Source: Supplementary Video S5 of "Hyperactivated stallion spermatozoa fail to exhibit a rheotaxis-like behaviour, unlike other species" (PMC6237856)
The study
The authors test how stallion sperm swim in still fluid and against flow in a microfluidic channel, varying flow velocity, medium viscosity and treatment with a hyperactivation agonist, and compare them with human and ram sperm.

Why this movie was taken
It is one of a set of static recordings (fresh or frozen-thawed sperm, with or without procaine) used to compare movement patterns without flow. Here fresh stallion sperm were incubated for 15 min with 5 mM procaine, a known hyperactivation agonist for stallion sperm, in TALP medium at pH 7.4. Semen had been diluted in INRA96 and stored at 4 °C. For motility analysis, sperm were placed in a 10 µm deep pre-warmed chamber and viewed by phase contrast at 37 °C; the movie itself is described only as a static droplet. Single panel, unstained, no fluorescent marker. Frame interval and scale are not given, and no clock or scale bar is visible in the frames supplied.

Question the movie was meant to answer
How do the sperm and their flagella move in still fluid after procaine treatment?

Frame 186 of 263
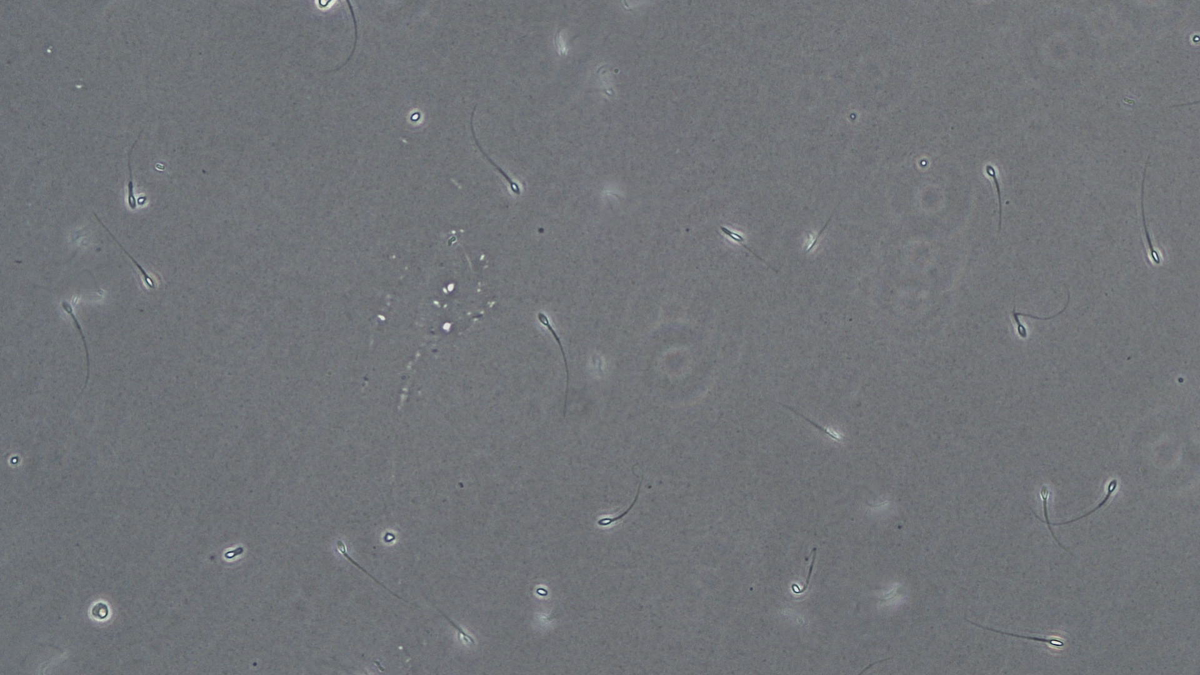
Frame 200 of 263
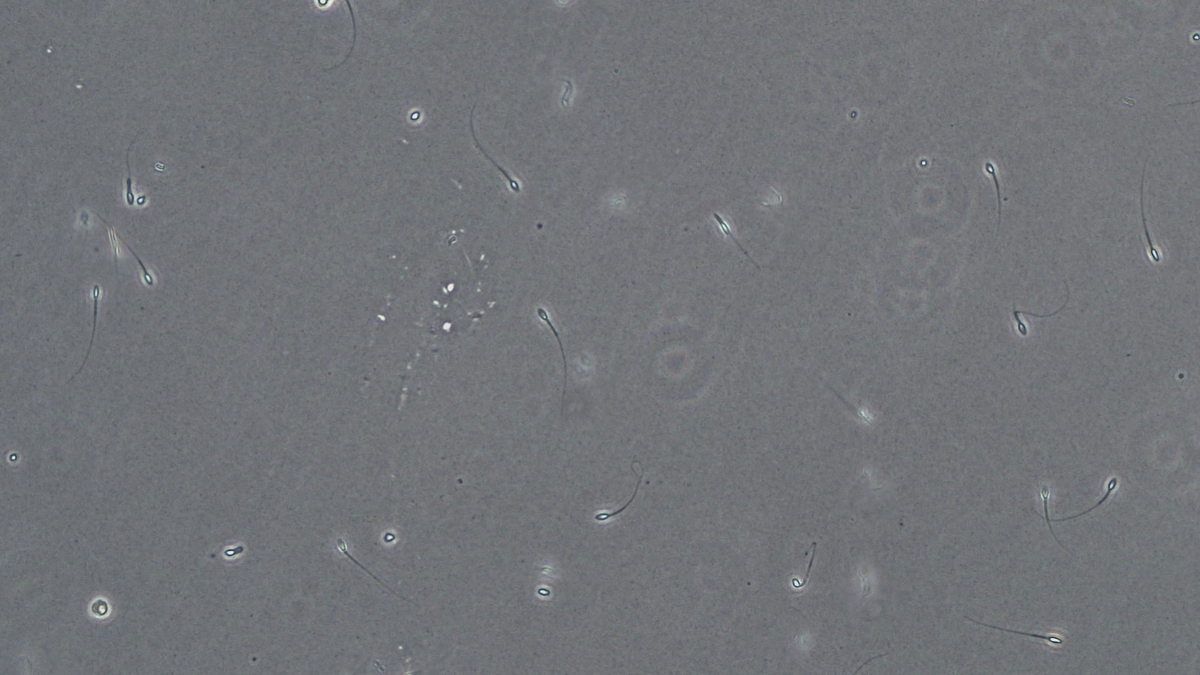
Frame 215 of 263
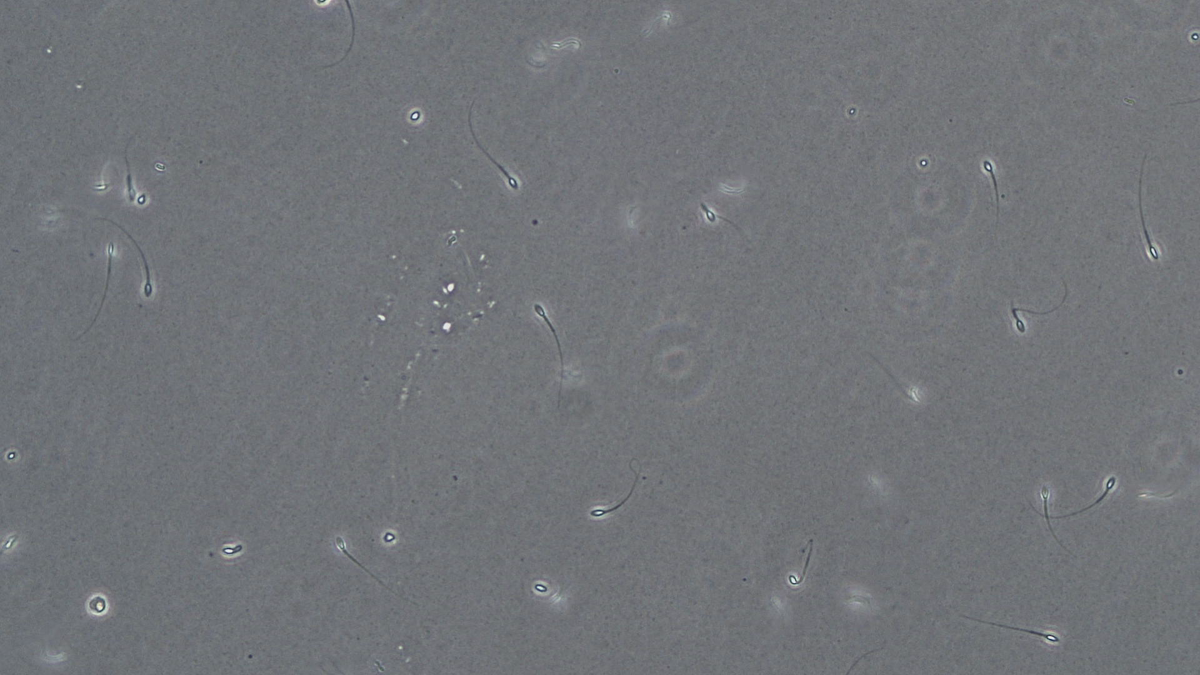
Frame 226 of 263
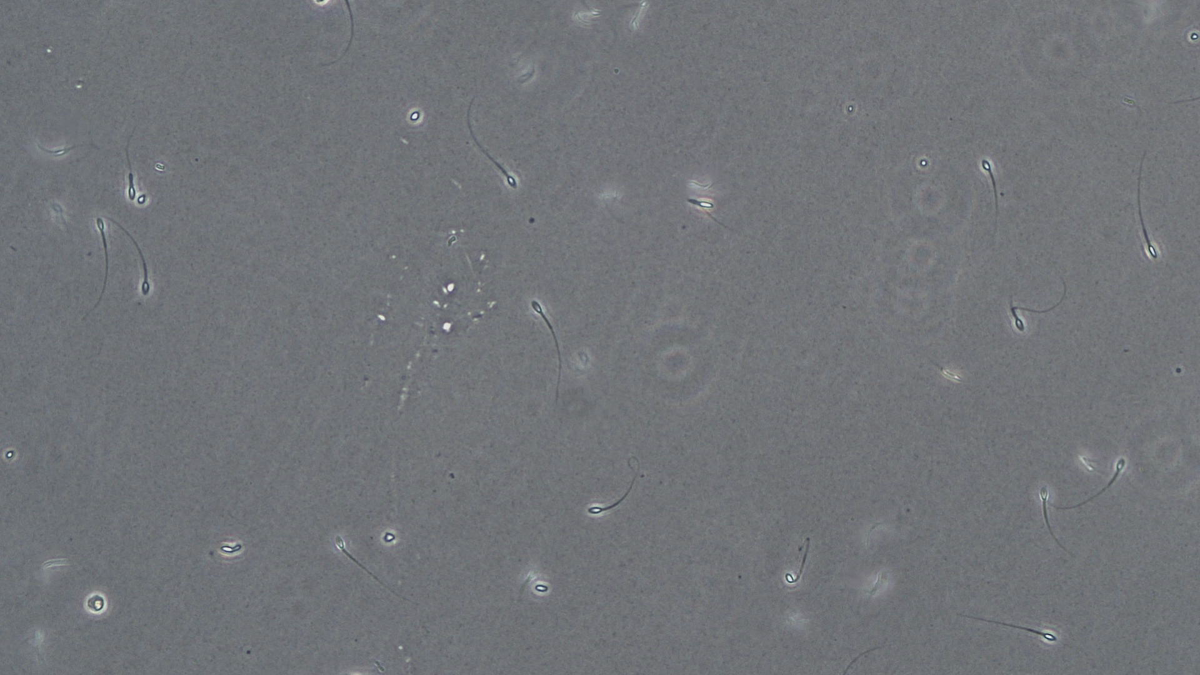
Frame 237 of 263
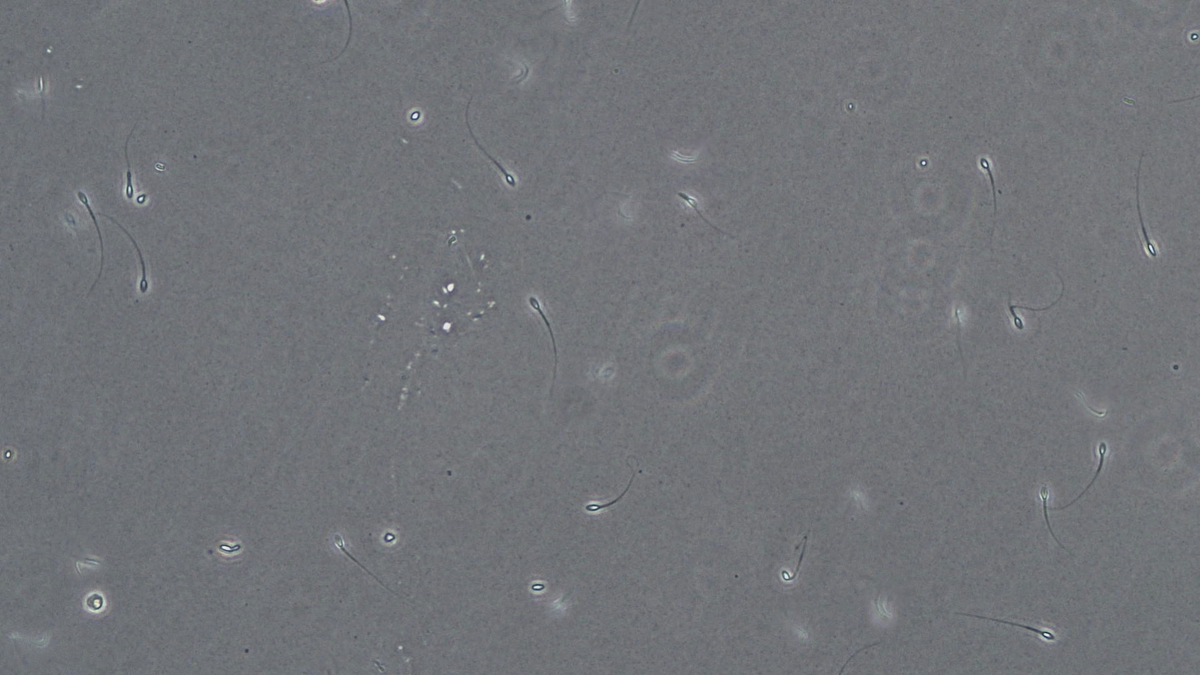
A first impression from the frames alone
A drifting sperm starts sustained headfirst motion after another sperm strikes it. Seen: up to about frame 180 this cell drifts slowly like other quiescent cells. A swimmer overlaps its head around frames 186 to 195. From about frame 195 to the end it moves headfirst by more than a sperm length, several times faster than before, and its tail curve changes. It keeps going after the swimmer is left behind. Known: nothing coasts at this scale, so continued motion needs continued force. Inference: contact may have freed a weakly beating cell from the glass or restarted a quiescent axoneme, for example through a mechanical or calcium response. Local flow from nearby swimmers is the main alternative. The long curved cell near the right edge was also shoved but nearly stopped when its swimmer moved off, so the responses differ.

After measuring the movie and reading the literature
Struck rigid sperm slides without a visible beat
After another sperm ran into it, one motionless horse sperm slid headfirst for more than its own length with its tail held in the same arc and then slowed, so it was probably dragged or pushed rather than switched back on, though no link to the other sperm could be seen.

What cannot be shown comes first: no link between the two cells is visible, the frame interval is unknown, and this is one cell. Of three resting cells seen struck and then tracked in this movie, only this one slid on after the swimmer moved away.

The event itself is real. The curved sperm near the left edge lay passive for 180 frames: it moved 0.36-0.39 px/frame, but after removing drift only 0.05-0.08 remained, so it was not held to the glass. A swimmer reached its head around frame 183 and circled there. From about frame 195 the cell went headfirst some 160 px, at a drift-corrected 2.2-2.5 px/frame in frames 224-254, while specks and neighbours drifted as before.

The claim of restarted swimming is not supported. Aligned on its head, the tail straightened during the encounter (9 px at the distal point), then returned to within about 1 px of its old arc, with no oscillation, in the roughly 18 late frames where it could be measured cleanly, while still moving. Nor was the motion sustained: speed fell to 1.91 and then 0.96 px/frame by the end.

Towing by the departing swimmer is the best guess, about 0.6. The cell's velocity lay within 20 degrees of the bearing to the swimmer at 13 of 14 positions, and in frames 216-231 it fitted that bearing better than the cell's own axis. Against this, frame 210 was 60 degrees off, frame 234 fitted the axis better, frames 237-250 do not discriminate, tracking is weak before frame 223, and the separation grew, so a fixed tether is excluded. The slowing came as the swimmer left view, but also as the tail lay across a neighbour's tail and near an out-of-focus circling cell. Pushing by that cell (0.15) and a beat too small or out of plane to see (0.12) remain open.

In the procaine-free control S4, one bent rigid cell was shifted in steps near swimmers, so brief passive displacement does not need procaine. No sustained slide was found in S2, S3 or S4, but that search was shallow.

The paper does not mention the event in the text, Fig. 6 or supplement examined. Nearest known: horse sperm agglutinate, and immotile cells in moving aggregates may be miscounted as motile (PMC8490572); swimmers can also entrain passive objects (PMC4992151). What is left is a single example, of modest interest: a sperm can move without visibly beating.

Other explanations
1) Axoneme restarted, or weakly beating cell freed (first reader), about 0.12. FOR: motion lasts about 55 frames after visible overlap ends and is axial after frame 236. AGAINST: old arc regained within about 1 px with no oscillation; the cell was already drifting with the fluid, so not stuck; it slowed; B and D did not restart. A beat that is small, fast or out of plane is not excluded.
2) Pushing or local flow by the out-of-focus circling cell, about 0.15. FOR: beside the tail in frames 232-263. AGAINST: present before contact without effect; neighbour and specks not carried; motion began before it reached the tail. No formal correlation of its passes with speed was run.
3) Sliding involving the neighbour's crossed tail, about 0.08: tails cross from about frame 228, after motion began; it could explain the late slowing.
4) Bulk flow, stage motion or file artefact, about 0.02: excluded by specks and uniform frame differences.

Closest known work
Nearest, opened: PMC8490572. Equine sperm agglutinate strongly in albumin/bicarbonate media, and it raises the possibility that immotile sperm in a moving aggregate could be counted as motile by CASA. Same: passively moved immotile horse sperm. Different: aggregates, not one cell apparently trailing another.
PMC4992151 (opened): Chlamydomonas entrains passive particles on close encounter, up to about 70 µm. Same: rare contact, long passive jump. Different: near-field carrying of beads by a front-flagellated alga.
PMC10866541 (opened): ultrasound makes some live immotile human sperm motile, nearest to the first reader's idea. Different: 20 s of ultrasound, cells graded motile afterwards.
PMC7463926 (bovine head-to-head agglutination): abstract only.
Left as new: one example of a single rigid sperm displaced more than its length after one collision, mechanism untested.

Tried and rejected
Head tracker of a check lost the cell after frame 190: discarded; only its pre-contact strips show a rigid tail. Free centreline traces (and the numbers of a check where the neighbour's tail crosses) jumped onto other structures: discarded, replaced by the constrained fit of a check. Contrast stretching found no tether. Other cells in S5: D moved about 35 px in frames 217-235, then returned to about 0.3 px/frame; B was shifted and turned about 30 degrees in 196-214, then drifted; a top-centre cell moved in steps to about frame 61, but contact was not inspected, so it is not counted; two cells not seen to be struck (E, G) moved smoothly. S4: bent cell moved in steps and turned near swimmers without a sustained slide; the tracker there is rough. Literature searches for sperm towing or hitchhiking found nothing closer. Tests not run: correlation of the circling cell's passes with speed; chance level for heading agreement; systematic search of S2-S4.

